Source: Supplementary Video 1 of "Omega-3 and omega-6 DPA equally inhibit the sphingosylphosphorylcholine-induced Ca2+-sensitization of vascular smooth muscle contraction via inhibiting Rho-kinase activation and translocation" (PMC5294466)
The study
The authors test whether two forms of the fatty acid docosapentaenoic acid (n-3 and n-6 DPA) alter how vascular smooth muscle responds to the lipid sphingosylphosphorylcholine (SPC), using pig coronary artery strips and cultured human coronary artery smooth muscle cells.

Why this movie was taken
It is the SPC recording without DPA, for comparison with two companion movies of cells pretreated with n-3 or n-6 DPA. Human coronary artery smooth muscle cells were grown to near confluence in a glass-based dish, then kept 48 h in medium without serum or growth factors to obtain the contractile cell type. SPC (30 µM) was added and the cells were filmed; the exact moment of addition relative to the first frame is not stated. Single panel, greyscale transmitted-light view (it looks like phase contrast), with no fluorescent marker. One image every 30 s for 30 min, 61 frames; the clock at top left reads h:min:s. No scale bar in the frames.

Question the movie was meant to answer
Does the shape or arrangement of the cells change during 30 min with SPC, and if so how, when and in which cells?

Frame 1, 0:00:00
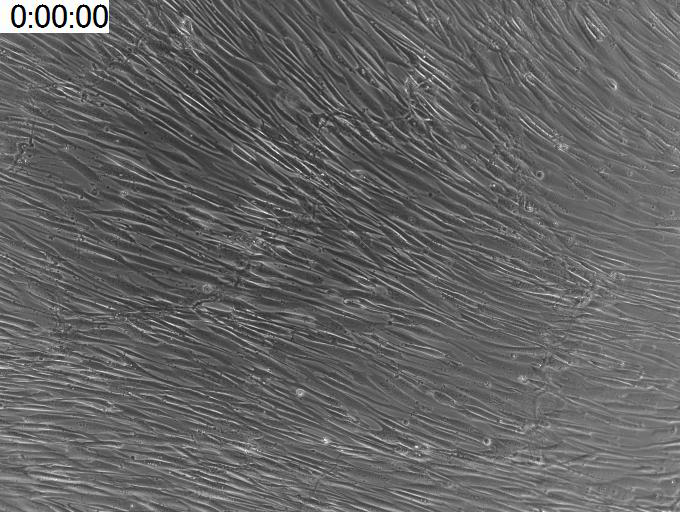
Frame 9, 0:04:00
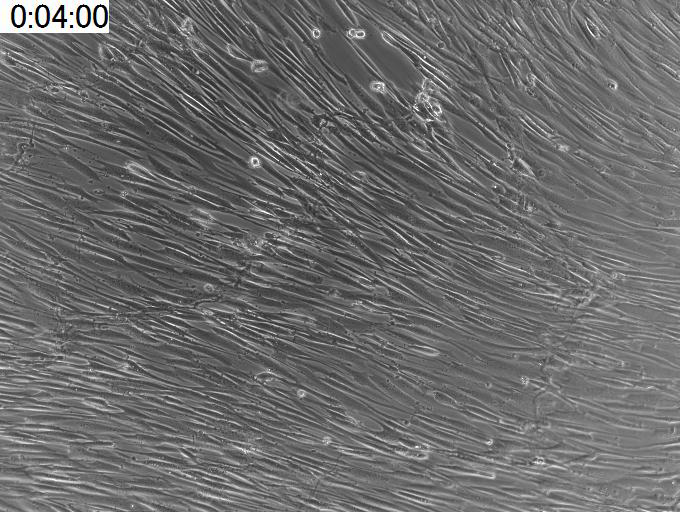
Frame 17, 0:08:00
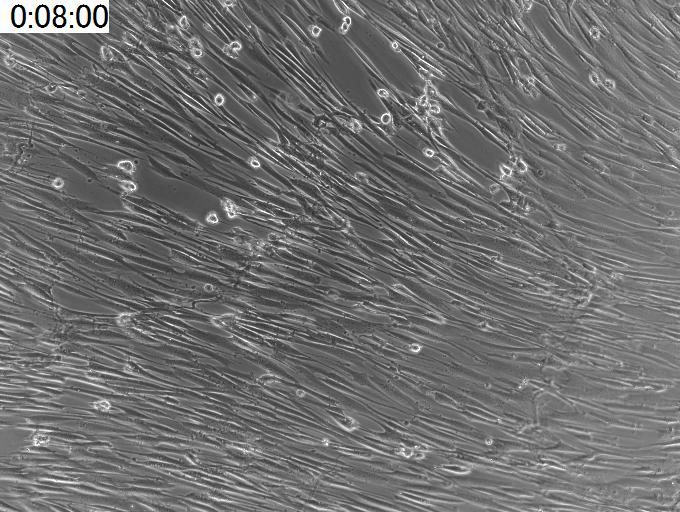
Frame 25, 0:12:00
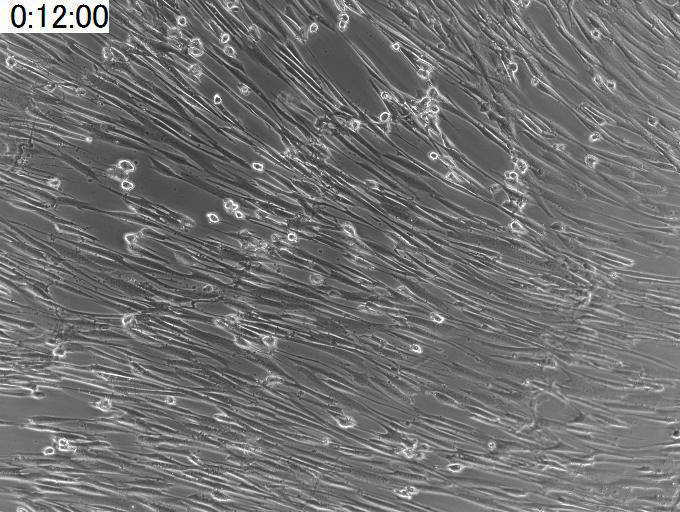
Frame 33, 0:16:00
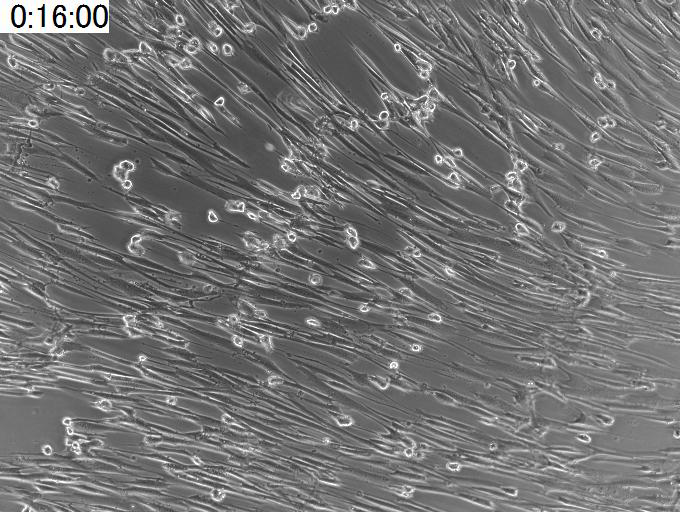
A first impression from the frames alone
Seams present before the response become the transverse cables on which the sheet condenses. Seen: irregular seams already cross the aligned spindles at 0:00. By 30:00, rows of rounded cells lie along the central and upper seams and form a nearly continuous beaded band, with bare strips running away from it along the cell axis. The aligned sheet therefore becomes a crossed pattern of axial gaps and transverse condensed bands. Inference: local matrix, overlapping cells or stronger adhesion at the seams sets where clumps form, so the final pattern could be partly predictable before contraction. The background does not mention such mechanical templating. A scratch or matrix ridge on the dish could also explain it.

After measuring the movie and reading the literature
A few old cross-lines become cell pile-up bands
When one sheet of human artery muscle cells was made to contract, two of five irregular cross-lines already visible in the sheet were later clearly covered by piled-up cells, but most cell clumps formed with no clear link to such lines.

Within 30 min of SPC this aligned sheet of coronary smooth muscle cells breaks into bare strips along the cells and into clumps of rounded cells. The first reader proposed that clumps form on seams already visible at the start. That holds for a few lines, not for clumps in general.

What speaks against it comes first. Of 94 new clumps, 19 touch a hand-traced seam (20%, against 15±4% for shifted seams, p=0.09). On a seam map computed from frame 1 alone, 33 of 94 touch, exactly chance. Of five traced seams, three show no significant enrichment. My tracing was not blind, and no second untreated SPC field exists among the files.

What remains is an effect by area, carried by large bands. New clump pixels lie within 10 px of the hand seams twice as often as expected (17.7% against 8.3±3.2%, p=0.005), clearly at two of five seams, the central and upper-left. The automatic map agrees (31% against 21±4%, p=0.014). About four fifths of this survives when frame 1 texture and brightness are allowed for (p=0.009 and 0.047). Tissue beside the hand seams drifts about 3 px toward them by 30 min, not detectably in the first 10 min. All p values come from correlated shifts of one field.

The seams themselves are ordinary: similar lines occur in the n-3 DPA dish at 0:00 and in the paper's serum-free culture with no SPC mentioned, so neither SPC nor a single scratch need explain them. Gap avoidance of seams is weak evidence, because the n-3 DPA movie shows it with seams that merely stay textured, and n-6 DPA does not. The final band is also not continuous.

My reading is that the sheet retracts toward whatever holds it, and that some seams in this field are among those places. I put seam bias of large aggregates at about 45% and chance at about 40%. Whether seams hold by matrix, adhesion or extra cell layers is untested and cannot be seen in phase contrast.

The paper prints these frames in Fig. 4 and describes only shortening and rounding. The nearest paper, PMC10008632, already describes contraction-driven holes, retraction and aggregates in smooth muscle sheets, with local density as the presumed trigger. What is left is a prediction test from a pre-contraction image, with mixed outcome. Blind tracing over several untreated SPC fields is the missing test.

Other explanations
1) Chance overlap of a few long bands in one field, helped by non-blind tracing. FOR: per-clump tests null; the area effect rests on two traces. AGAINST: area, motion and the texture-controlled test agree in direction. About 40%.
2) Seams are thicker or denser strips with more cells to round up. FOR: general frame 1 variance predicts clumps with larger z (3.8) than along-axis texture (2.2); density-driven clustering is published. AGAINST: about four fifths of the seam effect survives texture and brightness control, though these are poor proxies for cell number; nuclei were not stained. About 35% as part of the cause; overlaps with the main explanation.
3) Detection artefact: persisting seam debris scores as 'clump' and 'not bare'. FOR: n-3 DPA gaps avoid static seams just as strongly. AGAINST: pixels bright in frame 1 were excluded; n-3 DPA clump test is null (23.6% v 20.9%, p=0.33). Likely for the gap result; about 10% for everything.
4) Dish scratch or ridge. AGAINST: granular, irregular seams occur in more than one culture. About 5%; dish not inspected.

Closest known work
PMC10008632 (opened), the nearest: bovine aortic smooth muscle sheets, where contractility opens holes like brittle fracture and the sheet dewets into aggregates; a locally raised cell density is the presumed trigger, and multilayers plus contractility are required. Same: holes, retraction, attached aggregates, local heterogeneity. Different: spontaneous, over hours to days; no acute agonist. Left as new: only the test of lines visible beforehand against clump position within 30 min of an agonist, and that test is mixed.
PMC10019763 (opened): myoblasts accumulate and bilayer at stationary, matrix-dependent defects. Different: slow migration, no acute contraction.
PMC10801962 (opened): same group and protocol with paxillin knockdown; reports rounding and area in the passages read.
PMC9857160 (not opened, abstract only): SPC uptake and contraction.

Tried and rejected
Per-clump counts: null or non-significant on both seam maps; this narrowed the claim. Plain along-axis texture: z=2.2, clock contamination, replaced. Gap avoidance as proof: rejected, since n-3 DPA shows it with static seams and n-6 DPA does not. n-6 DPA clump result (p=0.002-0.03): not counted; 13 objects, a few on old knots, and one flipped map does as well. Seams as an early SPC effect: rejected. 'Nearly continuous band': axial bundles still cross between the chains at 30:00. A check returned nothing and was replaced by a check.

